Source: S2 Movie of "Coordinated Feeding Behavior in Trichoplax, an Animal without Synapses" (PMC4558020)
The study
The authors combine live light microscopy, from whole animals down to single cells, with electron microscopy to examine how Trichoplax adhaerens, a small flat marine animal with six cell types and no synapses, behaves with and without food algae.

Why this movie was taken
It is the whole-animal view of an animal on a glass surface with settled Rhodamonas salina microalgae. The animal is the laboratory Grell strain, with no experimental treatment described for this movie. Single panel, confocal microscope, transmitted light (grey) merged with fluorescence (red), both with 543 nm illumination. Red is the natural fluorescence of algal pigment (phycoerythrin); the small red particles are algae. Dark particles inside the animal are inclusions in fiber cells and show where those interior cells are. One frame every 4 s; the printed clock runs from 0 to 792 s. Scale bar 200 µm.

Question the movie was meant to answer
When Trichoplax is on algae, what happens over time to its position and outline, to the cells in its interior, and to the algae beneath and around it?

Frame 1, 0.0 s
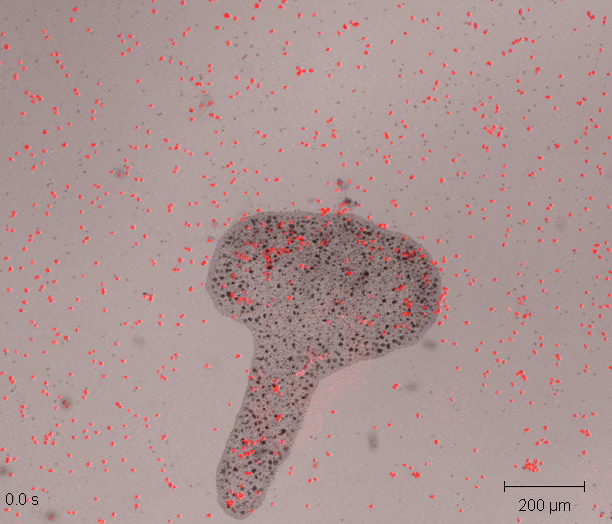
Trichoplax feeds without mouth, gut, muscle or synapses. Its thin body has an upper epithelium, a thicker lower epithelium facing the glass, and a layer of branching fiber cells between them. From other work, cilia on the lower epithelium carry the animal by gliding, lipophil cells there secrete material that lyses algae, and gland cells are probably secretory and signalling; crystal cells, the sixth type, lie near the rim. Digestion is external, in the space beneath the body, so the animal must hold still long enough to keep what it releases. The movie asks how travel, body shape, interior cells and algal lysis are coordinated.

At the start the body is strongly asymmetric, a broad lobe about 580 µm across drawn out into a long arm, as a flexible sheet allows. The fiber cells, marked by their dark inclusions, fill the interior but leave a narrow pale rim. Many Rhodamonas beneath the animal remain compact and brightly phycoerythrin-fluorescent, so they are probably still intact. A faint diffuse fluorescence under the body near the arm's base and in the adjacent water, where few algae remain, suggests pigment from algae lysed earlier, though out-of-focus light could contribute. One frame cannot show whether the animal is gliding or paused.

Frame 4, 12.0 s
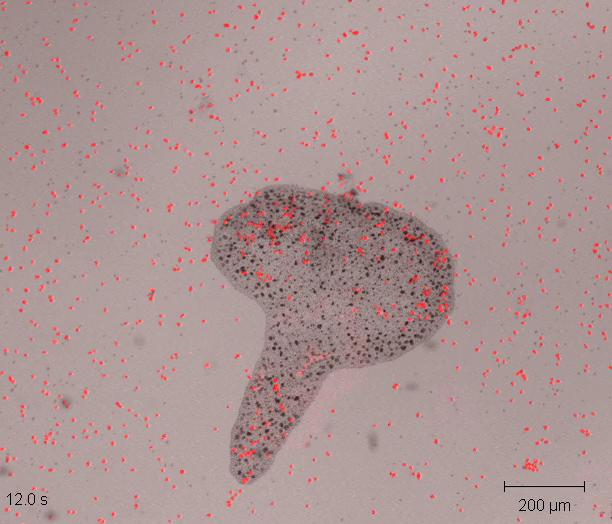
The animal is gliding, broad lobe leading and arm trailing, so it has not yet settled to feed. The front of the lobe advances about 65-70 µm in 12 s, roughly 5-6 µm/s, and the arm's tip is drawn forward slightly faster, uncovering algae that stay on the glass. Beating cilia on the lower epithelium probably drive this, though they are not resolved here. Because the lobe's rear edge near the arm base hardly moves, the sheet deepens and the arm shortens, so regions must advance at different rates. The fiber cells move with the body and still leave the pale rim; no independent churning is evident.

Algae beneath the arm stay put, but several clumps within the lobe's outline shift with it, perhaps stuck to the body or pushed by cilia. They remain compact and bright, with no clear new lysis. The diffuse fluorescence stays behind as the body moves, supporting pigment left from earlier lysis.

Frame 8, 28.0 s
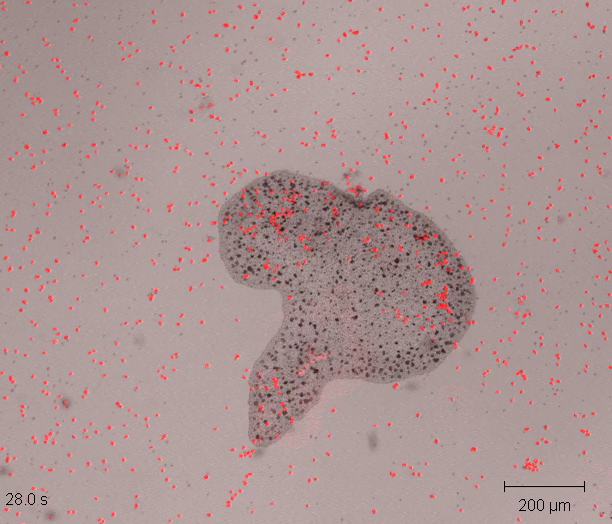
The animal is still moving, but the movement is becoming spreading more than translation: the trailing arm is drawn into a widening lobe. The arm's tip advances about 100 µm in 16 s (roughly 6 µm/s), while the lobe's leading flank gains about 50 µm (3 µm/s), slower than before. The lobe's rear edge beside the arm now spreads about 35 µm backward, so different parts of the sheet move in different directions. The footprint of the whole body grows by about 8% in these 16 s, so the sheet is flattening and not just changing outline; in other work placozoans expand like this as a feeding pause begins (PMC10133484). Diverging ciliary traction, with the contractile tissue relaxing, could produce it. The front edge stays indented at a clump of algae and debris while the rim on both sides advances, perhaps because it is locally snagged.

Fiber cells travel with the tissue, without visible churning. Some algal clumps in the lobe still shift with it, but many near the advancing flank hardly move as the rim glides past. Algae remain compact, and the pigment streak at the arm base stays fixed as tissue crosses it, so no new lysis is evident.

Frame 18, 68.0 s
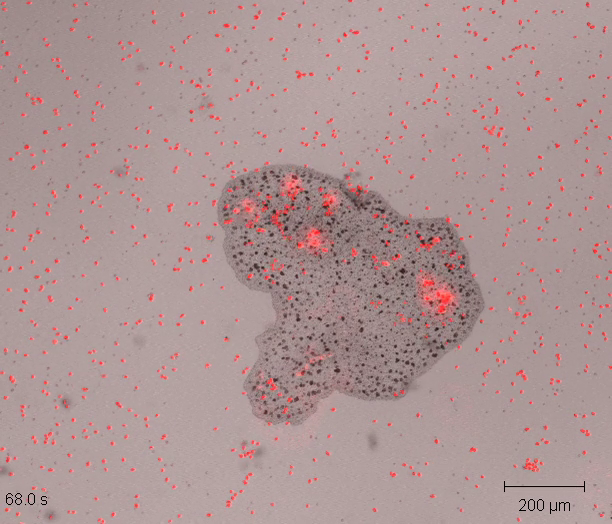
The animal has flattened, stopped and begun to feed, and a brief contraction accompanies the start of lysis. The arm tip draws in about 50 µm and the leading flank advances about 25 µm, but both have nearly halted by 48 s. By 56 s the body covers about 20% more glass than at the start, and its once smooth rim is scalloped, probably because local ciliary drive no longer pulls in one direction.

Between 56 and 64 s the interior of the upper lobe and flank draws inward by roughly 5-8% of its area while the rim dips about 3%; the flank then springs back by 68 s. The arm does not join in. At 64 s, within one 4 s frame, about six separate patches in those same two regions gain diffuse phycoerythrin haloes, as expected if algae rupture, and none does in the arm. Algae between patches, and those outside, stay compact, which favours local release. In other work lipophil granules lyse nearby algae within about 2 s, and some animals contract during that release and then flatten again (PMC12013895). Whether contraction and secretion share one trigger is not visible; a diffusible signal or mechanical pull could link sites hundreds of micrometres apart. Stopping first would keep the spilled contents beneath the body.

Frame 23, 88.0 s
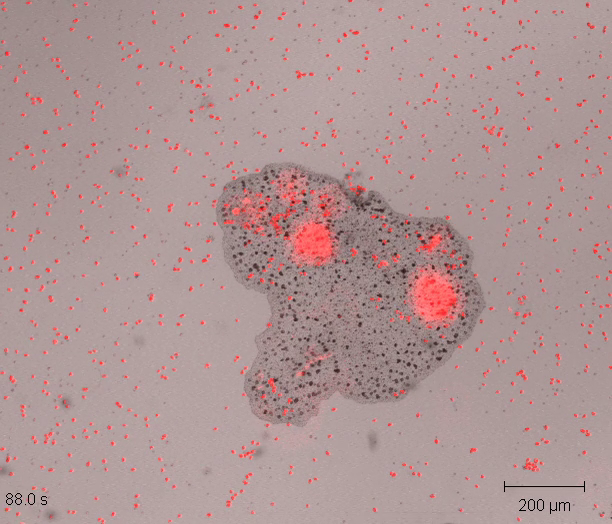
Lysis is now intensifying at a few sites rather than spreading across the whole lower surface. The patch near the flank, followed a few seconds later by the lowest one in the upper lobe, grows from a loose halo around distinct algae into a nearly uniform phycoerythrin pool, about 130 and 105 µm across by 88 s. Their bright centres expand fastest until about 80 s, then more slowly, as expected if many clumped algae rupture within seconds and the pigment diffuses through the thin space beneath the body.

The three smaller patches in the upper lobe peak near 76 s, then dim and blur, probably because fewer algae burst there and their pigment is diluting. Compact algae persist just outside the pools and between patches, so the lytic activity stays local; lipophil cell secretion remains inferred. One more clump near the flank may be starting to blur.

The body recovers from its brief contraction and stays in place, keeping the pigment beneath it. Its interior is not still, however: around the upper pool, algae and fiber-cell inclusions shift together at 1-2 µm/s and reverse direction within seconds while the rim holds. Churning, known from other feeding placozoans (PMC12013895), has therefore probably begun locally, whereas fiber cells in the arm hold their positions.

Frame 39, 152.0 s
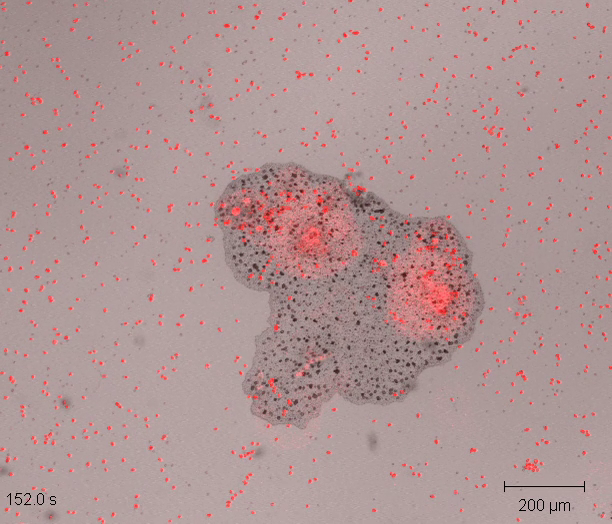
The animal is in the digestive phase of its pause, holding its released food in place as it spreads beneath the body. Both large phycoerythrin pools widen continuously, to about 240 µm across, while their bright centres shrink and dim after about 115 s. Diffuse pigment beneath the body stops increasing at about the same time, so release lasts roughly 50 s and then only dilution remains. The growth implies roughly 50 µm²/s, plausible for diffusion of a protein this size in a thin water layer, although stirring could contribute.

The upper pool blends with the fading patches beside it, and the doubtful clump near the flank forms only a weak halo before loosening into separate algae. I see no other major burst. Many algae under the body remain compact.

Little pigment shows beyond the rim, so the stationary body probably limits its escape, leaving time for digestion and uptake. Around the upper pool the interior keeps oscillating at about 1-1.5 µm/s until roughly 124 s, then nearly stops by 136-152 s, while fiber cells elsewhere mostly hold their positions. Churning thus comes in bouts, and the pools keep widening when it is weakest, which favours diffusion as the main cause of spreading.

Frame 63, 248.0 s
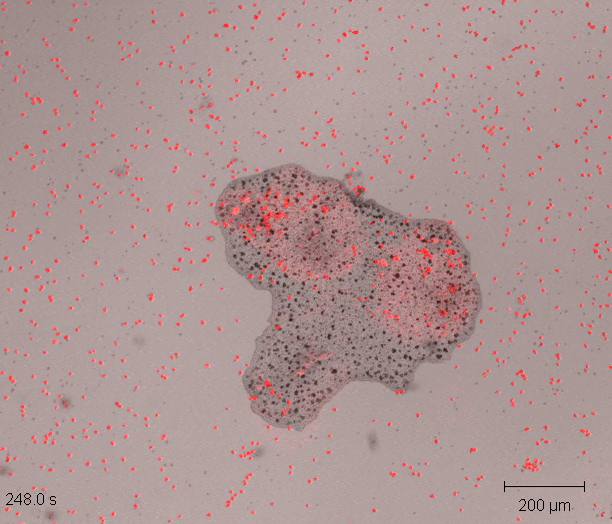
The animal is still retaining its meal, but the lysis pulse is spent, its interior churns and the body is beginning to reshape. The bright centres of both phycoerythrin pools fade by about 200 s into broad, dimmer patches, while the pool edges creep outward much less than before and little pigment crosses the rim. Total diffuse pigment beneath the body falls by about a third; intact algae outside hardly dim, so bleaching is probably minor and uptake or movement out of focus may contribute. The upper pool's centre ends darker than its surroundings, which diffusion alone would not produce; local tissue thickening, algal remains, or tissue pressing down and displacing pigment are possible.

Interior motion rises again from about 168 s. Between about 208 and 236 s fiber-cell inclusions and some algae circle the upper pool together at 0.7-0.8 µm/s in one direction beneath a nearly fixed outline. That is churning, which may mix digestion products. Many algae beneath the body remain compact.

Between 232 and 248 s the rim between arm and flank retracts about 50 µm, erasing the cleft and drawing interior tissue around with it, while one corner lags beside debris, perhaps stuck. The upper rim also smooths. The footprint has shrunk about 3-4%, so contraction is beginning, but the whole animal is not yet gliding away.

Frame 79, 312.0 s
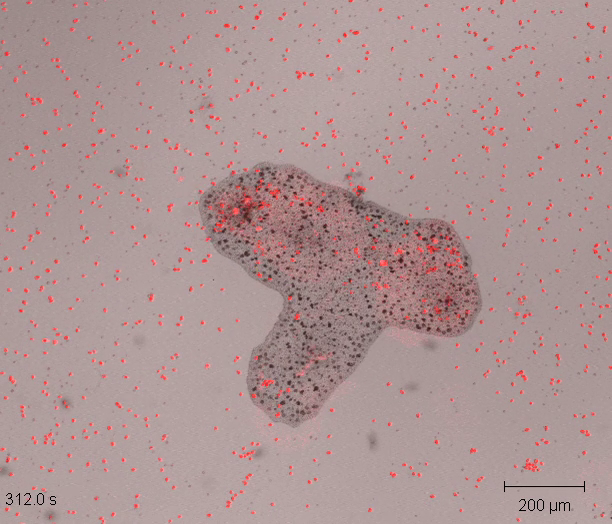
The animal is contracting and reshaping without yet leaving. Its footprint shrinks by about 10%, reversing much of the flattening seen when it stopped; in other work, placozoans end a feeding pause by detaching their edges, contracting and then moving on (PMC10133484). Its lobes pull in different directions while the tissue between them withdraws, probably through contraction plus returning local ciliary drive. The lagging corner comes free of the debris by about 260 s, supporting a snag, and by 300 s that rim has drawn in about 150 µm (roughly 3 µm/s). The upper lobe's tip advances about 40 µm, mostly after 280 s, while the arm tip and far flank barely move. The rim becomes smoother, as if neighbouring regions are pulling together again.

The retreating flank exposes a faint strip of phycoerythrin on the water side, so some of the meal is now lost from cover. Beneath the body the two pools flatten and blur together, with no new lysis burst.

Surviving algae and inclusions keep rearranging, and tissue near the upper tip darkens where algae cluster. This fits local bunching or continued churning, although deformation of the sheet also moves these cells.

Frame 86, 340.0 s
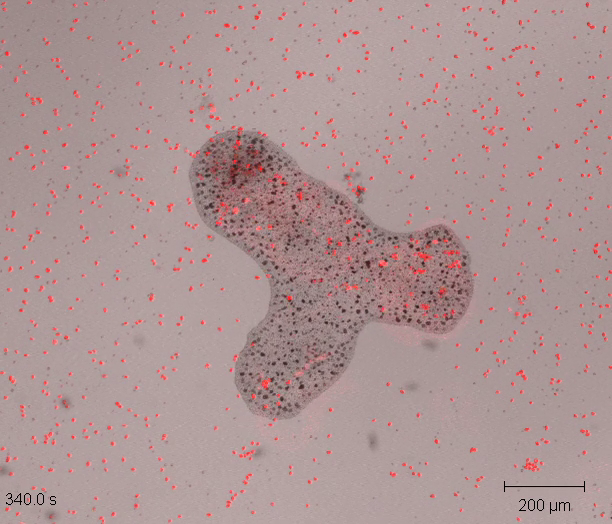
The animal has begun to leave its feeding site by stretching, with the upper lobe gliding away while the far flank lags. The lobe's tip barely moves until about 320 s, then advances roughly 80 µm in 20 s, reaching about 5 µm/s, close to its pre-feeding gliding speed. The arm shifts about 30 µm sideways, and the far flank draws in only about 20 µm. The tissue between upper lobe and flank narrows into a waist, as expected if the lobe's cilia have resumed driving and the sheet transmits tension to regions still holding on.

Several algal clumps stay fixed on the glass while tissue passes over them, which supports gliding. The dark zone near the tip advances past one such clump, so it belongs to the tissue rather than to the algae beneath; thickened or bunched interior tissue is likely. That motion makes any continued churning hard to separate from deformation.

Withdrawing rims expose faint phycoerythrin beside the flank, so the feeding pocket is opening. No new lysis burst appears, and many algae remain compact.

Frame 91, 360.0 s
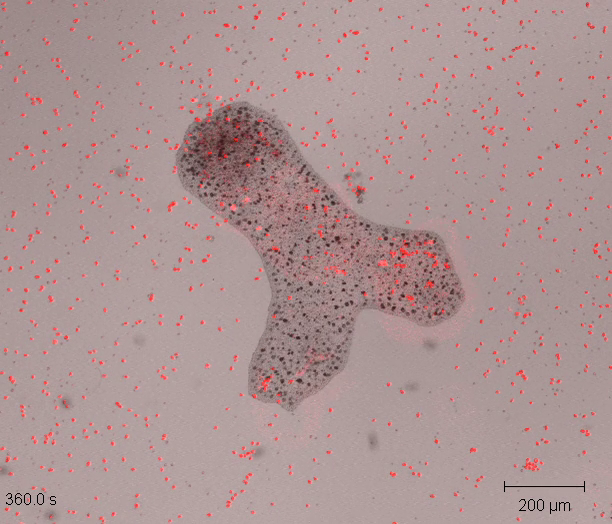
The upper lobe keeps pulling the animal off its feeding site, but the other lobes follow only slowly, so the body is still stretching. The lobe's tip gains about 70-75 µm in 20 s, steadily at nearly 4 µm/s until about 356 s and then more slowly, perhaps because tension from the lagging tissue resists its cilia. The arm slides about 35 µm sideways and narrows, its end now angular as if still locally attached, while the far flank draws in some 20 µm, more at its upper corner.

The dark zone in the leading lobe widens and its fiber-cell inclusions look more crowded, so interior tissue is probably thickening or bunching there. Churning could contribute, but deformation hides it.

Some swollen-looking algae and the arm's pigment streak stay fixed on the glass as tissue passes over them, whereas algae under the flank are drawn inward with it. Phycoerythrin now lies uncovered around the flank and arm end, so the animal is abandoning part of its digested meal. I see no new lysis.

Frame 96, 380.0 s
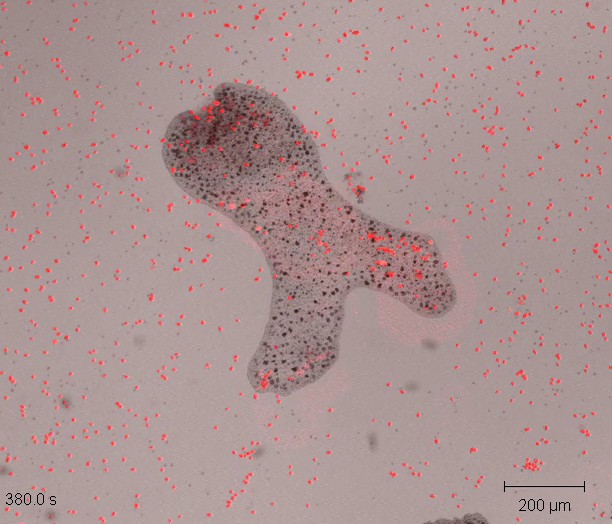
The animal is still pulling away from its meal, but its leading lobe is now fanning out and its front edge is being split. The lobe's tip advances about 45-50 µm in 20 s (roughly 2.4 µm/s, slower than before), while both sides spread 35-50 µm, so local ciliary drive probably now points in diverging directions. From about 372 s a notch forms where the rim meets several algae. The rim there hardly moves while its neighbours advance, suggesting a local snag, as at 28 s. A dark streak runs inward from it, so part of the earlier darkening may be a crease in the sheet rather than bunched fiber cells.

The arm end loses its point and draws in about 40 µm, while the flank narrows and carries its algae inward, exposing a wider crescent of phycoerythrin on the glass. I see no new lysis.

A second animal, probably Trichoplax, noses into the field by 364 s, then partly withdraws after about 372 s, without contact.

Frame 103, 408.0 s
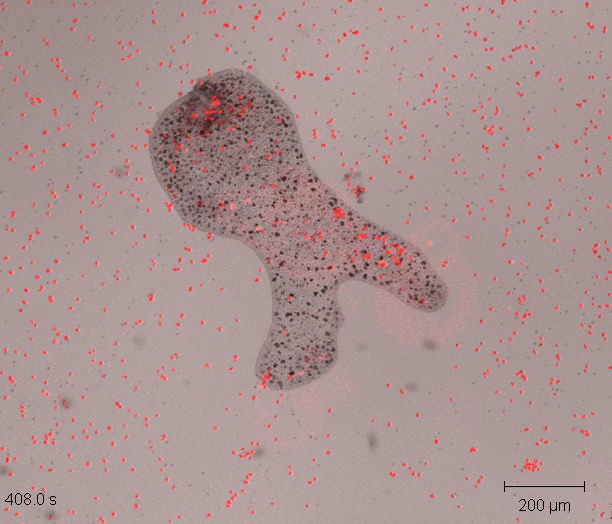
The leading lobe closes its split front and spreads into one rounded lobe, so the animal advances slowly while still stretched off its feeding site. Its tip gains about 35-40 µm in 28 s (1.3 µm/s), slower again. The lips of the notch close from about 388 s, leaving only a dark pucker by 408 s. Algae at the notch end up beneath the body almost where they sat, which supports a snag that the rim is gliding past, although the pucker means it may still be held there. The darkness shrinks to that pucker while fiber cells elsewhere in the lobe look less crowded, so tissue folded or raised over the algae explains it better than lasting bunching.

The lobe's rear margin also spreads outward, covering pigment again. The flank narrows to a finger: its upper corner retracts about 60 µm, leaving an alga on the glass, while its end moves only about 25 µm. A clump of algae travels roughly 100 µm toward the waist, probably on stretching tissue or by ciliary transport. The arm hardly moves, perhaps still anchored. I see no new lysis, and the second animal leaves by 388 s without contact.

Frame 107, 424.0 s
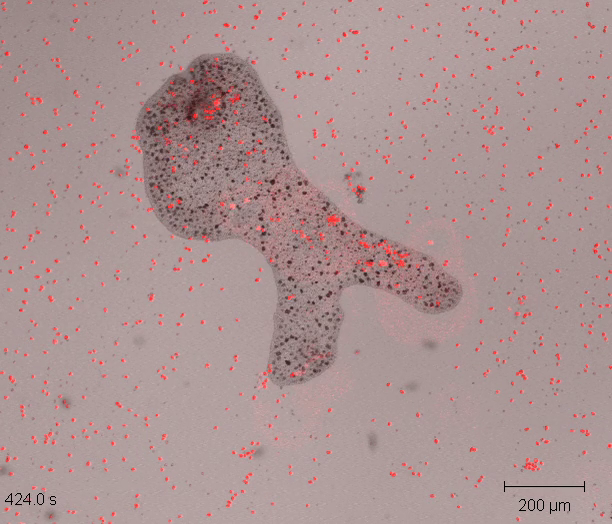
The animal is now being stretched from both ends: its leading lobe speeds up again while the lagging flank reverses and glides back over its abandoned meal. The lobe's tip creeps at about 1 µm/s until 416 s, then advances at roughly 3-4 µm/s. One side gains about 30 µm while the opposite side draws in, so the lobe is mainly translating rather than fanning out. The flank's finger extends about 35 µm the opposite way, re-covering pigment, while several algae beneath it stay put. Opposed local ciliary drive is the likely cause, without strong body-wide steering. The footprint grows by a few per cent, so the contracted sheet is starting to spread again.

The closed notch reopens by 416-420 s, then becomes a shallow dent by 424 s as the rim moves on. The algae and darkest tissue behind it hardly move on the glass, suggesting a local tether or tissue raised over the clump.

The arm's outer corner retracts about 35 µm, leaving algae behind and weakening the case for firm anchoring. I see no new lysis or clear churning.

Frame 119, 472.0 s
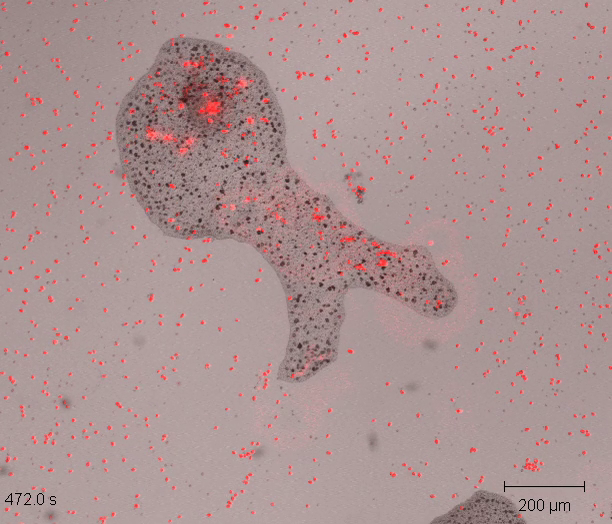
The animal has flattened, paused and begun a second round of feeding, this time in its leading lobe alone. The lobe spreads about 40-50 µm at its front and outer side, both margins have halted by about 448 s, and by 464 s the body's footprint has grown about 11%. Its algae stay compact through 464 s. Between 464 and 472 s the lobe's interior draws inward by about 6-7% and its rim area dips about 3%, while the waist and trailing lobes hardly change. Haloes of phycoerythrin appear faintly at 468 s at several sites about 250 µm apart and are clear in four or five patches by 472 s. Stopping, a brief contraction and near-simultaneous lysis thus recur in the earlier order, and contraction and lysis share the same territory. That fits lipophil secretion and contraction answering a common or spreading signal, though nothing here reports the signal. The trailing lobes, over old pigment, show no new burst, so the whole body need not feed together.

The arm narrows and its outer corner draws in about 25 µm. The notch is gone by 432 s, yet a dark ring persists around the algal clump behind it, with a paler centre over the algae, so the tissue is probably thickened around or lifted over them. A second animal enters by 464 s, without contact.

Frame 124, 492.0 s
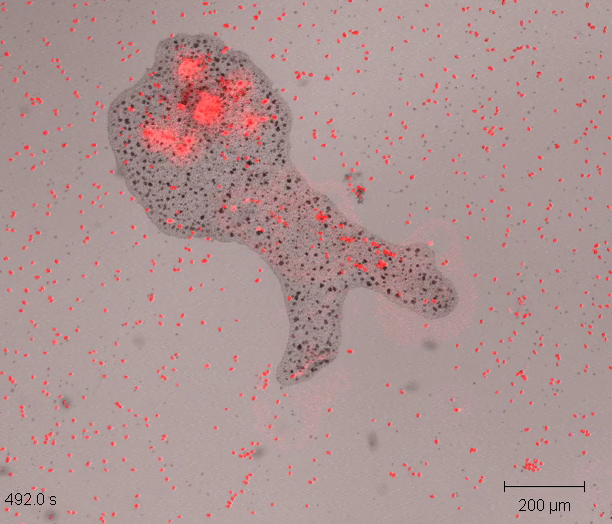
The second feeding pulse is strengthening, again as discrete bursts within the leading lobe. The central patch fills in by 480 s to a nearly uniform phycoerythrin pool about 75 µm across, and the long patch behind it widens to about 150 µm. The patches nearest the front and on the inner side, faint from the outset, brighten most after 480-484 s. The sites therefore begin together and then differ in how fast pigment accumulates, probably because more algae, or more tightly clumped algae, rupture at some. Diffuse pigment is still rising at 492 s, so rupture continues after the first trigger. Compact algae persist between pools, consistent with local lipophil cell secretion.

The lobe re-expands after its brief contraction: its sides spread roughly 15-20 µm and its front rim turns scalloped, as in the first pause, probably as ciliary drive loses common direction. The dark zone shrinks as the lobe spreads, which fits thickened tissue flattening against the glass. Interior tissue around the pools shifts a little by about 488 s, so local churning may be starting. The waist and trailing lobes show no new lysis, and the second animal withdraws without contact.

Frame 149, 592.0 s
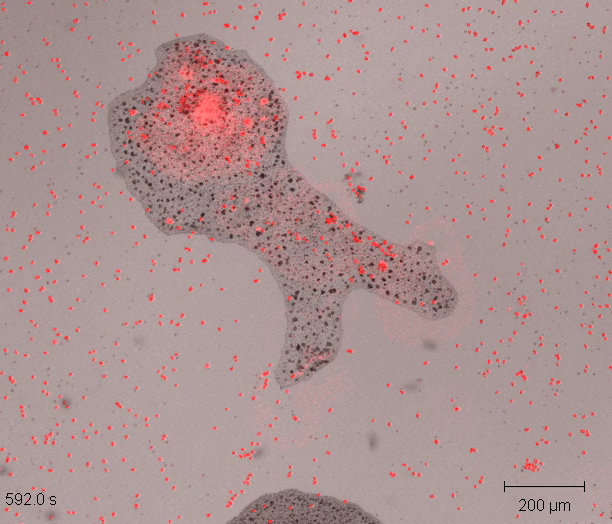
The lobe is now in its second digestive pause, holding station while its interior churns and the contents of lysed algae mix beneath it. The central phycoerythrin pool swells until about 520 s as neighbouring patches loosen and merge. By 592 s they form one dim field over 300 µm across, with only a shrunken central core still bright. This repeats the first meal: a lysis pulse lasting tens of seconds, then dilution by diffusion and stirring. The core may last because more algae burst there, or because the dark tissue beside it covers a deeper pocket.

From about 496 s fiber-cell inclusions and algae around the core move together at 1-2.5 µm/s, swirling or surging and reversing direction within seconds, beneath an outline that barely changes. This vigorous churning slows after about 560 s. Interior tissue then begins to stream from the lobe into the waist at about 0.6 µm/s, carrying inclusions and regrouping algae there without a new burst, so motion reaches tissue that did not lyse algae. Little pigment crosses the nearly stationary rim, so the body again retains its meal.

Another animal noses in by about 532 s, draws back, returns by 576 s and stays near the edge without contact.

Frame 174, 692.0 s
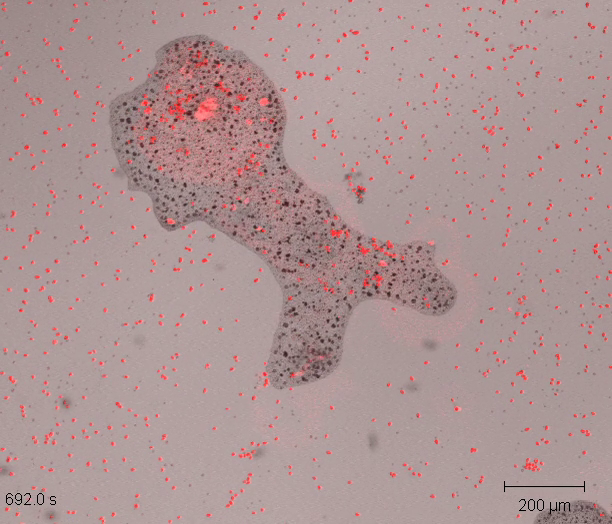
The leading lobe stays in its digestive pause, with its outline almost fixed, while its interior tissue streams into the rest of the body. Fiber-cell inclusions flow from the lobe through the waist at about 1 µm/s, and from about 610 s on into the arm. They crowd in the waist, where tissue darkens by about 676 s, and the arm's end broadens by roughly 25 µm as tissue arrives, so internal transport probably inflates or unfolds it. The swirling around the central core has meanwhile nearly stopped. Churning has thus changed from local stirring to long-range flow, which might share digestion products with lobes that did not lyse algae; that role is a guess.

The phycoerythrin field evens out and creeps toward the waist, consistent with dilution and mixing. The central core shrinks from about 80 to 60 µm but becomes sharper-edged, which free diffusion would not produce; pigment is probably trapped in algal remains or a deeper pocket. I see no new burst.

The margin where lobe meets waist indents up to about 50 µm, mostly after 676 s, leaving a corner beside an alga, perhaps snagged. The lobe itself has not resumed gliding. The neighbouring animal withdraws by 624 s; an animal edge reappears elsewhere by 692 s, without contact.

